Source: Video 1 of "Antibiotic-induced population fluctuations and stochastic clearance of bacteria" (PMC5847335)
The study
The authors place isolated Escherichia coli cells on LB agar with or without antibiotics, follow each micro-colony by time-lapse microscopy at single-cell resolution, and count the growing cells in each over time. They compare drugs that suppress growth with drugs that kill.

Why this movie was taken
It is the no-drug control. The cells are the antibiotic-susceptible wild-type strain NCM3722, grown exponentially in drug-free LB, then put in a glass-bottom dish under an LB agarose pad at 37 °C. Imaging is phase contrast with a 60× oil objective; there is no fluorescent marker, and cells appear dark on a grey background. Single panel, one field of view. Images are 20 min apart; the file has 90 frames but only about 14 distinct images, so each is repeated. Set-up normally took 1–2 h after the cells were placed under the pad, so the first image is not time zero. No clock or scale bar is visible in the first and last frames.

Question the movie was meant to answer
Without antibiotic, what do individual cells and their descendants do over time, and how do separate micro-colonies compare?

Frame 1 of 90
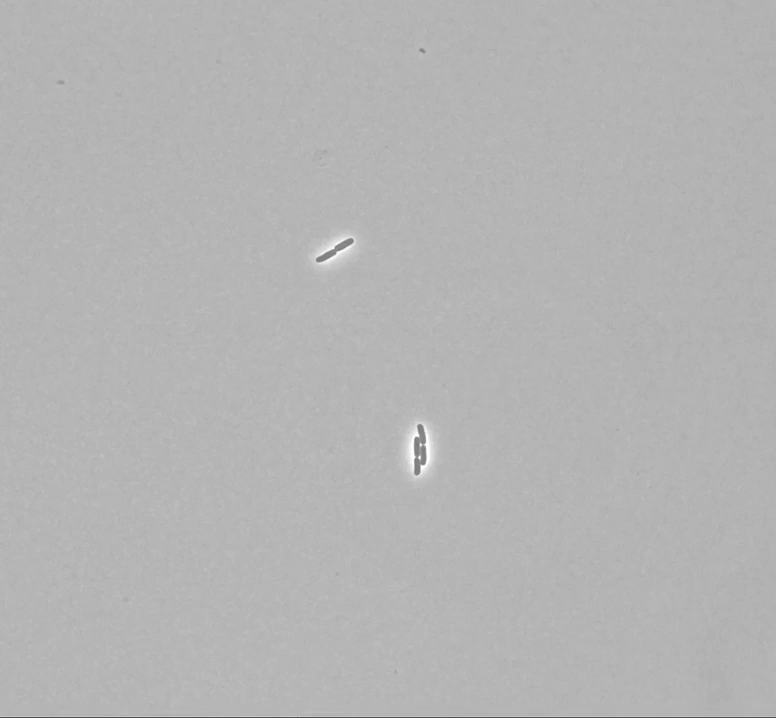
These are wild-type *E. coli*, rod-shaped cells that lengthen by inserting peptidoglycan along their side walls and divide when an FtsZ-guided septum closes at midcell. Each daughter inherits ribosomes, enzymes and envelope from its mother, so under the pad, where cells cannot swim away, descendants stay together as a clone. The control asks how reliably a lineage multiplies when no drug interferes, and how much separate clones differ by chance; stochastic death or arrest under antibiotic can only be judged against that baseline.

Two micro-colonies are already under way. The upper one is a pair joined end to end at a deep constriction, so its division is complete or nearly so. The lower one has four cells in two side-by-side files, as expected if a founder divided once, its daughters slid alongside each other, and each divided again. The clones probably differ by one generation, although the founders were not seen. All six bodies are evenly dark, short and smooth, with no sign of lysis or filamentation. In rich LB at 37 °C this species can double in about 20 minutes, so having so few cells after a typical 1–2 h set-up suggests a lag during handling, but one image cannot show the growth rate.

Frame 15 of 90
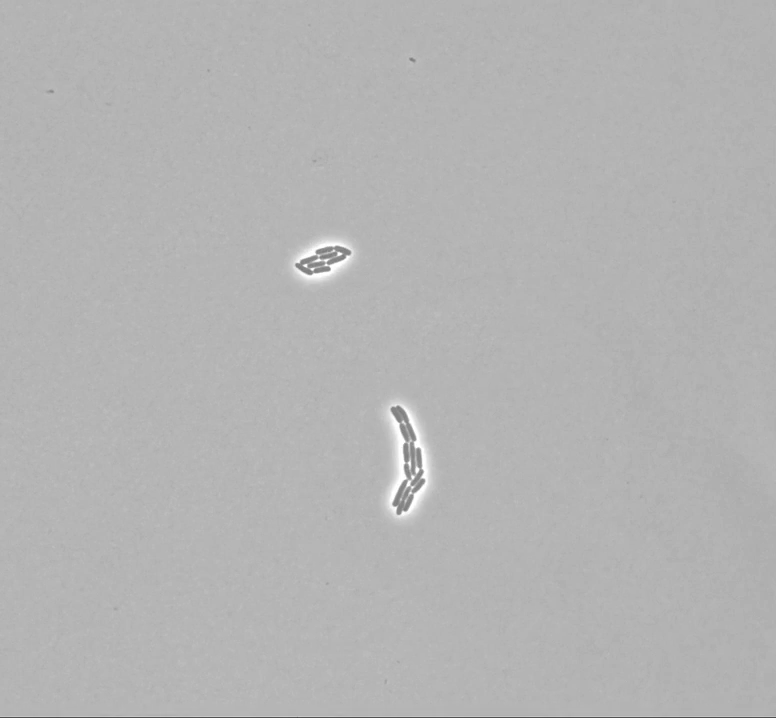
Both clones are now growing at close to the species' maximum rate, but division is less regular in the lower one. Over two imaging intervals, about 40 minutes, the upper clone went from two cells to four to eight, one doubling per 20 minutes, so any lag suspected earlier is over. The lower clone went from four bodies to about seven to fourteen, short of the sixteen that perfect timing would give. The shortfall lies in two undivided rods, one mid-clone and one on the concave edge, each about 1.6–1.8 times the usual length. The lower clone still covers about 1.8 times the upper one's area, as at the start, so its cells kept elongating while some septa came late. From other work, *E. coli* growing this fast starts new replication rounds before earlier ones finish, since copying and segregating the chromosome takes longer than one doubling.

Growth also shapes the clones. In the upper one, the inner daughters slid past each other, forming a compact patch. The lower clone lengthened as a straight double file, then bent and splayed near one end, probably buckling as elongating cells pushed against neighbours and agarose friction. No cell has visibly lysed.

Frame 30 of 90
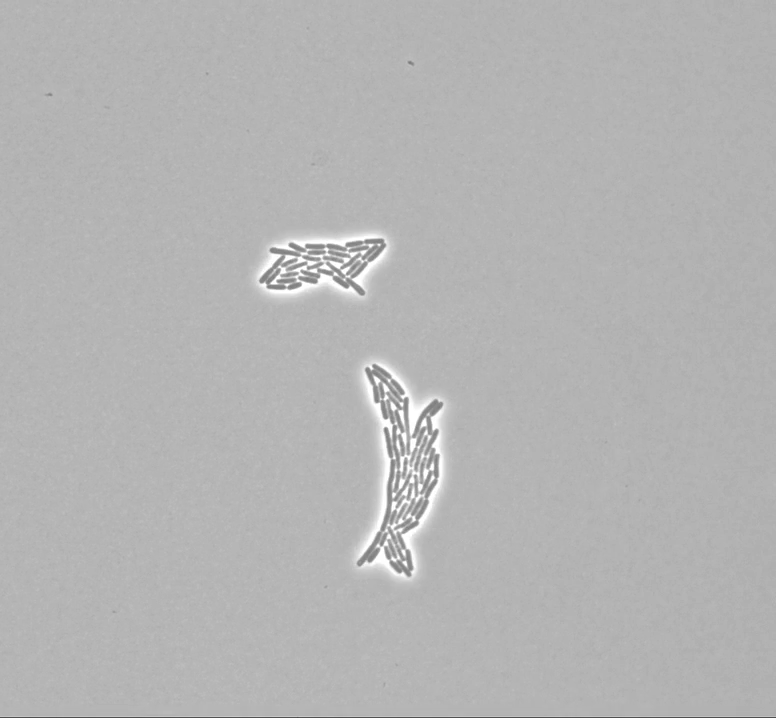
Both clones are still in unrestricted exponential growth, but one lower-clone cell is becoming a filament: it elongates without dividing on schedule. Over two imaging intervals, about 40 minutes, the upper lineage went from eight cells to sixteen to about 32, and the lower from fourteen to somewhere in the fifties. The lower clone still covers about 1.85 times the upper one's area, a lead a little under one generation, so crowding has not noticeably limited nutrients or oxygen in either.

The filament lies on the lower clone's concave edge. Probably descended from the overlong rod seen there before, it reached about three ordinary cell lengths, then appears to have divided off one piece near an end, leaving a body nearly four lengths long without the deep gaps that separate neighbouring rods. It grew about as fast as its neighbours, so division failed rather than growth; the cause, perhaps a local replication or septation fault, is not visible. Other overlong rods share this clone, while most cells divide normally.

Every cell elongates, so the push accumulates. Interior cells stay aligned side by side as a monolayer, while files buckle and split outward, giving the upper patch a protruding arm and the lower clone forked ends. No lysis is visible.

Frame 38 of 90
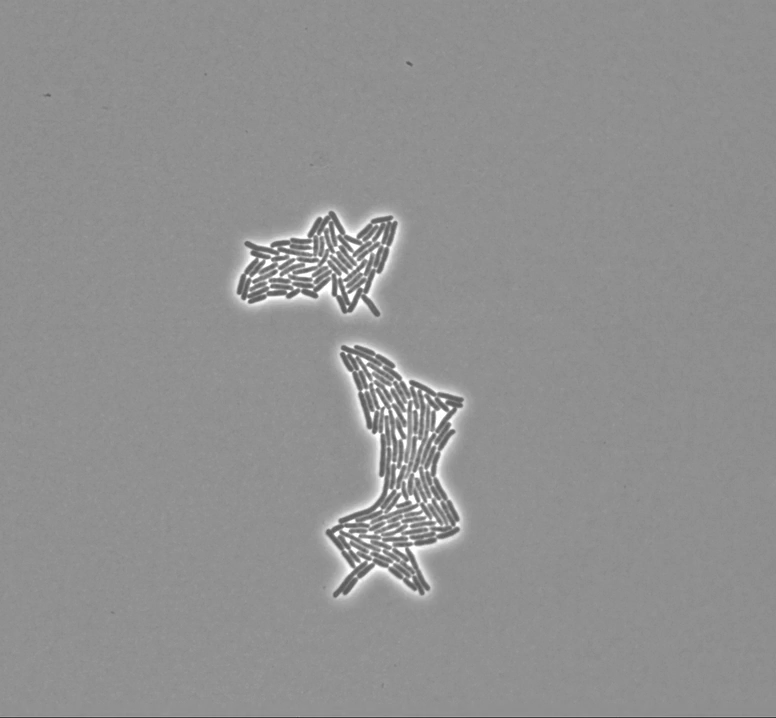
Both clones completed one more doubling in a single 20-minute imaging interval: the upper lineage went from about 32 cells to about 64, and the lower from the fifties to somewhat over a hundred. Their areas rose by the same factor, about 2.3, so nutrients and oxygen still appear sufficient and the lower clone's lead persists.

Accumulated growth pressure is now reorganising the monolayers. In the lower clone, the gently curved sheet folded into a sharp zigzag: cells near its lower end turned crosswise while the middle stayed aligned lengthwise, and the earlier fork beside its upper arm filled in. The edge filament is still undivided over at least four cell lengths and bends smoothly through the fold. The upper clone broke into small patches of parallel cells meeting at angles, with new arms. In other *E. coli* monolayers under agarose, growth likewise fragments the sheet into such domains (PMC6180060).

The expanding clones are closing the gap between them. Some central cells look paler, probably from overlapping phase halos, since they remain intact; no lysis is visible.

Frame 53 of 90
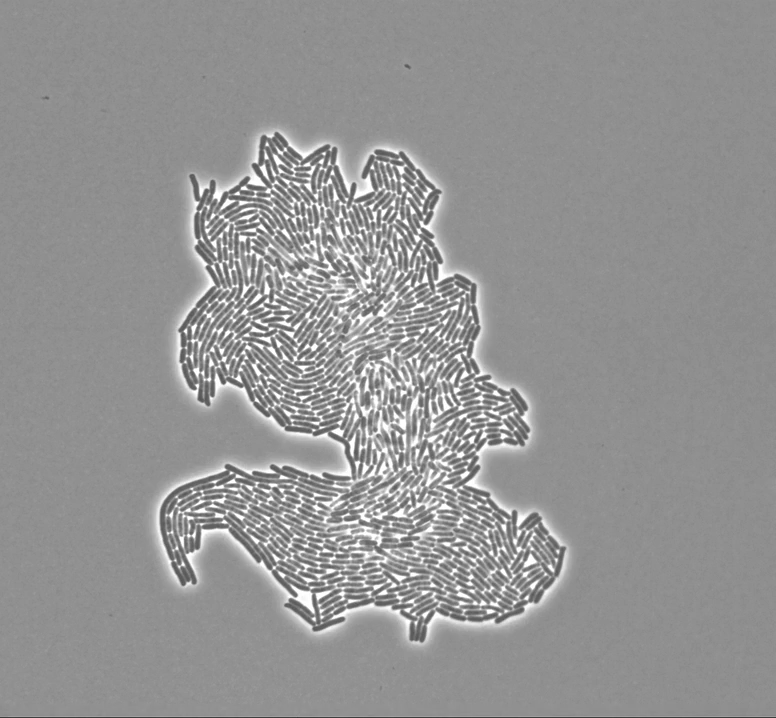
The two clones grew into each other and now form one sheet. Over two imaging intervals, about 40 minutes, the covered area rose about 4.6-fold, taking the population from nearly 200 cells to very roughly 850. That is one doubling in 18–20 minutes, so crowding has not visibly slowed overall growth, although separate counts can no longer be followed confidently across the seam.

On contact, cells at the tip of the lower clone's upper arm turned crosswise against the upper clone, as expected when rods elongate against an obstacle. One interval later the boundary was lost among swirling aligned domains. The filament along the lower clone's edge now curls round its hooked arm, about seven ordinary cell lengths long and still intact.

The sheet has also begun to leave its single layer. A few cells first overlapped at the fold in the lower clone; now paler, blurred, crossing cells run through the centre, including the zone where the clones collided. In other LB-agarose microcolonies, compression pushes cells into a second layer near the centre, or often at the contact point when two colonies collide (PMC4208374), and the same is probably happening here. Pallor there likely reflects overlap and defocus, not death: no lysis is evident, and the margin remains one layer thick.

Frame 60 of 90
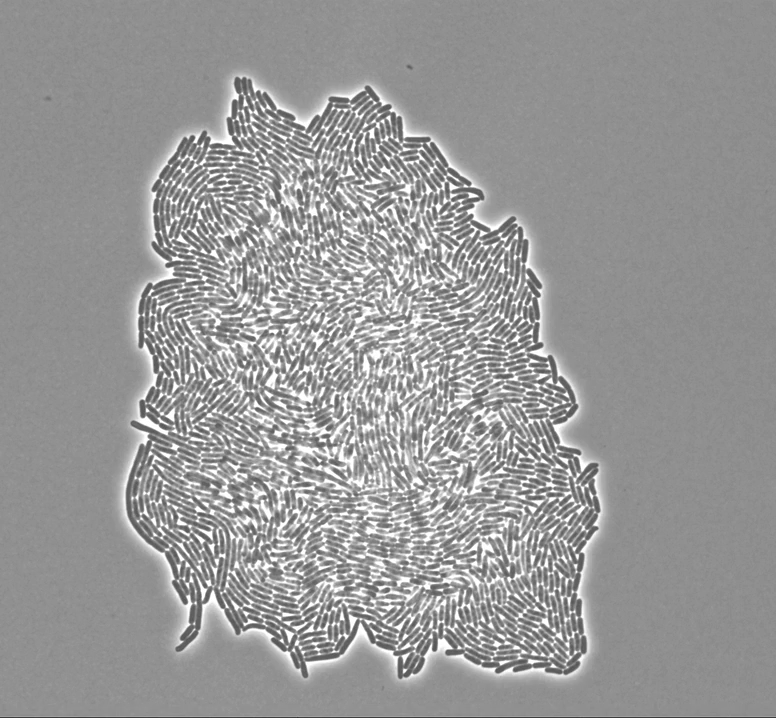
The merged population grew to very roughly 1,500 cells, but its covered area rose only about 1.7-fold in this 20-minute interval, after more than doubling in each of the two before. Cells stacked out of the layer could account for the shortfall: in other LB-agarose microcolonies, area growth drops when a second layer starts while nutrients are still ample (PMC4208374). Slower growth inside is also possible, because interior rods already look shorter than those at the rim, although overlap blurs their ends.

Expansion also closed the deep bay between the clones. Cells from both sides filled it, and the inside of the lower clone's hooked arm filled in too, leaving a compact outline with short spurs. Rods probably flow most easily into open space, where no neighbours push back. A thin file of rods still juts out where the bay's mouth closed. Just below it, the long filament, still without a clear septum, lies along the rim.

The lengthwise column and the crosswise band below it remain recognisable, so alignment partly survives a doubling. Pale, smeared and crossing rods now extend well beyond the former centre into the newly closed region, suggesting that stacking is spreading wherever cells are compressed. The margin remains mostly a single layer of distinct, dark rods, and no lysis is evident.

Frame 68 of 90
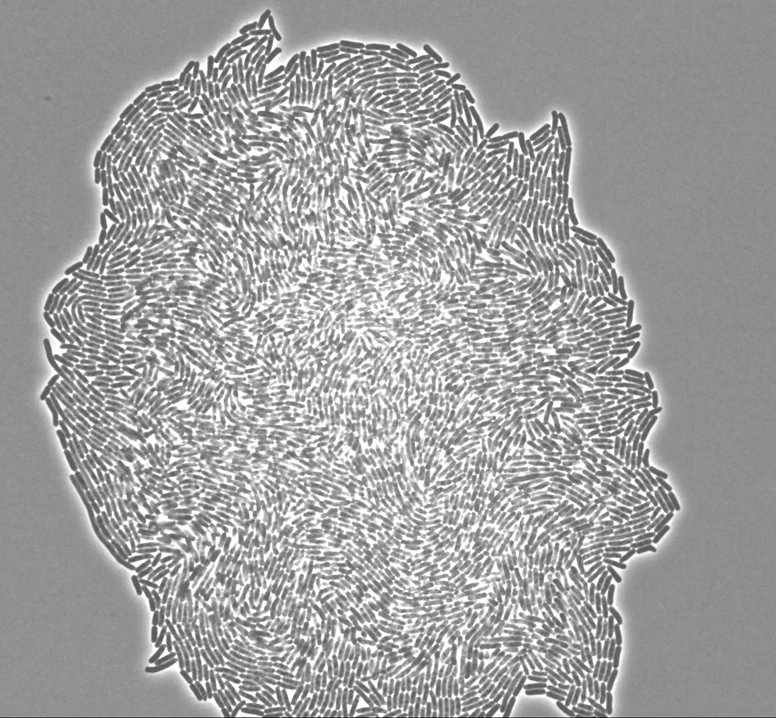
The population is still expanding fast, but its growth rate can no longer be read cleanly because the colony's lower end has left the field. In this 20-minute interval the visible area rose 1.5–1.6-fold and the greatest width about 1.35-fold, while matching the whole outline gives nearer 1.25-fold spread. Total area growth was therefore probably about 1.6–1.8-fold.

The zone of shorter, slimmer interior rods has widened as the colony grew, while rods at a given depth behind the rim look about as long as before. That could mean smaller cells as growth begins to slow, since *E. coli* size falls with growth rate, but bright halos and overlap could also trim their outlines.

Interior growth evidently pushed the margin outward, carrying existing spurs and notches with it. The central column and crosswise band have bent into curved domains, and rods along the lower clone's flank lie parallel to its edge. Most central rods can still be resolved individually, so an orderly layer persists in the focal plane, although cells stacked above it would be out of focus; overlap is clearest in scattered patches. No lysis or arrested lineage is evident.

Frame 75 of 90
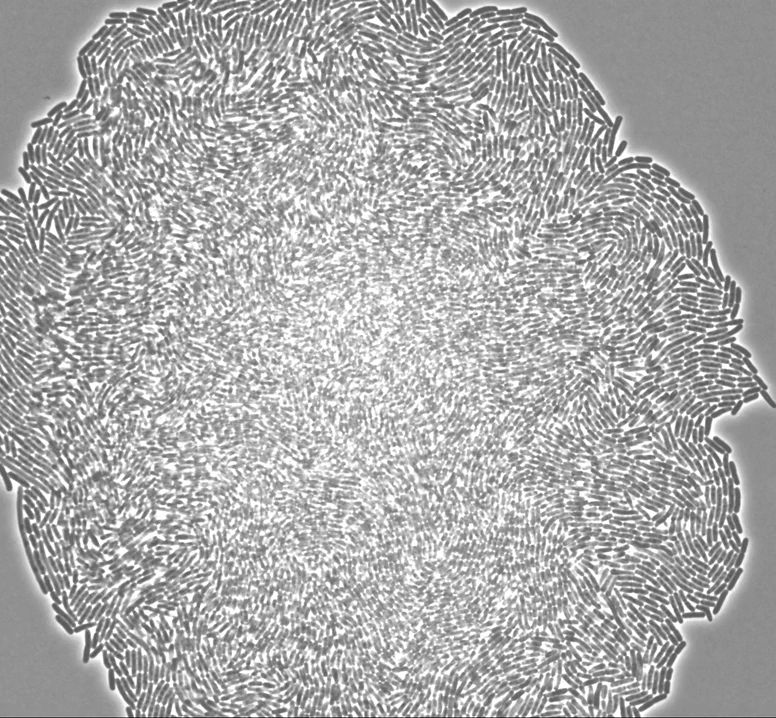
The sheet is still spreading rapidly, and a contrast between rim and interior has become pronounced. In this 20-minute interval, features near opposite flanks moved about 1.3 times farther apart, and the visible outline as a whole fits an expansion nearer 1.25-fold. Equal spread in all directions would imply about 1.6–1.8-fold area growth, so the colony remains somewhat below a doubling in area, although most of the outline is now cropped and stacked cells are not counted.

Edge rods keep their length and dark outlines, while bodies toward the centre become progressively shorter, slimmer and paler, apparently under half the rim length. Crowded cells may be depleting nutrients or oxygen and dividing faster than they elongate; in LB batch cultures, *E. coli* leaving steady growth divides reductively into ever smaller cells (PMC10653891). Compression could also tip rods upright, shortening their projection, and halos could narrow them. Rows of short bodies persist, so alignment is not lost everywhere.

Most of the rim remains one layer of distinct rods, with outer files often lying along the edge. No lysis is evident, but individual interior lineages can no longer be followed.

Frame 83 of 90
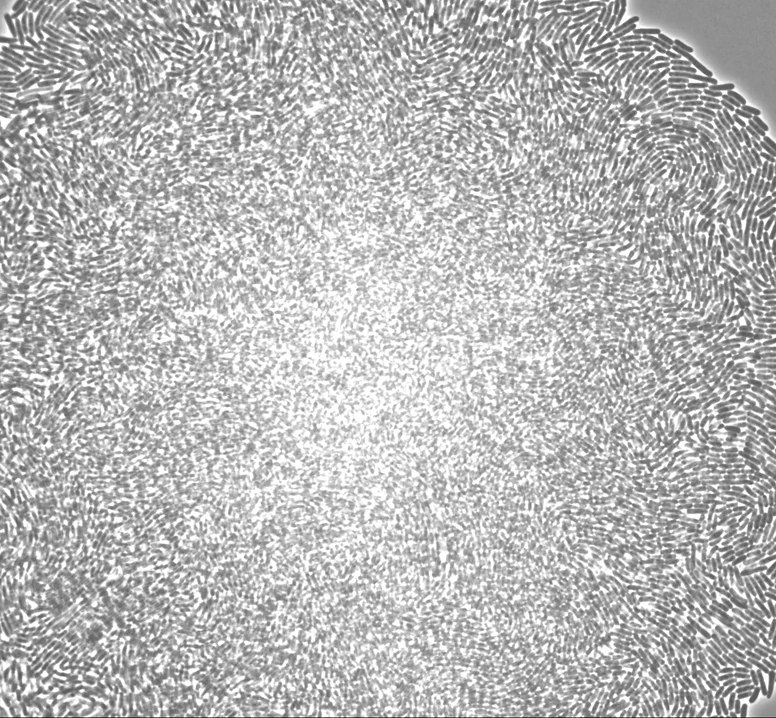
Growth is still distributed through the sheet rather than confined to its rim. A whorl of concentric rods near one flank and a stacked patch near the opposite flank, if matched correctly, moved about 1.3 times farther apart in what was probably one 20-minute interval. That implies about 1.7–1.8-fold area growth, so interior cells must still be elongating close to their earlier rate, although the true count is lost because the colony now overfills the field.

The shrinkage is reaching cells that earlier looked normal. Even allowing for outward drift, rods around the stacked patch have become shorter, slimmer and paler. Dividing faster than they elongate would produce this, probably as oxygen or nutrients decline, and could let cell number rise faster than area. Tilting under compression remains possible, particularly at the centre, where overlap or defocus now hides individual bodies.

Surviving rim cells remain long, dark and single-layered. No lysis is evident, but death could not be recognised in the centre.

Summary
Each *E. coli* rod elongates, divides at midcell and leaves both daughters in place, so lineages expand as touching clones. Times run from the first image, not plating. The clones grew from two and four cells to about 32 and 50-odd by about 80 min (frame 30). They merged into roughly 850 cells by about 140 min (frame 53). Until then the total length of rods doubled about every 18–20 min, with little sign of crowding limiting growth. Division was less regular: in the lower clone a few cells elongated without dividing on time, and one grew into a filament.

Because every rod lengthens, the clones became pushing sheets: files buckled, aligned domains formed, and rods overlapped at the fold, the contact zone and the centre. Once overlap spread, covered area rose only about 1.6–1.8-fold per 20 min. By about 180 min (frame 68), the colony had outgrown the field. By about 220 min (frame 83), interior landmarks were still separating at a rate implying 1.7-fold area growth per interval. Interior bodies, however, looked shorter, slimmer and paler than those at the rim, which may mark the start of nutrient or oxygen limitation.

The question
Without drug, both founding groups multiplied exponentially, and no lysed or lost lineage was evident while cells could be distinguished. The upper clone doubled its count almost exactly every 20 min (2, 4, 8, 16, 32, about 64). The lower clone's count ran slightly below that pattern because some divisions were late, but its area stayed about 1.85 times the upper one's. Its lead, a little under one generation, was present at the start and so reflects an earlier division or lag rather than faster growth.

The movie answers this partly. Frames 1–38 show it clearly. By frame 53 the clones had merged, and later crowding, overlap and cropping prevent lineage counts and could hide rare deaths. Two clones cannot measure variation between micro-colonies, and founders that failed before imaging or outside the field would be missed.

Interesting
1. One cell on the lower clone's edge formed a filament without drug (frames 15–60), reaching about seven ordinary cell lengths while neighbours divided. A long, septum-free body there is clear in each image from frame 23 to frame 60; that it is the same cell throughout is likely, and the cause is unknown. In the paper's cefsulodin movie filaments also form and some burst, so a filament alone does not show drug action. FtsZ and SOS reporters would separate a septation fault from DNA damage.

2. Interior cells look smaller than rim cells (frames 60–83). They may be dividing faster than they elongate as oxygen or nutrients fall. Confidence is low to moderate, because tilting, overlap, defocus and phase halos also shrink outlines. Confocal imaging with a membrane dye and a growth-rate or oxygen reporter would separate these.

3. The clones buckle into domains and a whorl, merge without a lasting boundary, and overlap near old folds and the seam (frames 30–83). Growth stress probably overcomes rod alignment and then agarose confinement, as in other LB-agarose microcolonies (PMC4208374, PMC6180060). Domains are certain and overlap is very likely, but the mechanism is inferred, and whether lineages mix is unknown. Varying agarose stiffness, imaging in three dimensions and marking each founder with a different fluorescent protein would test these.

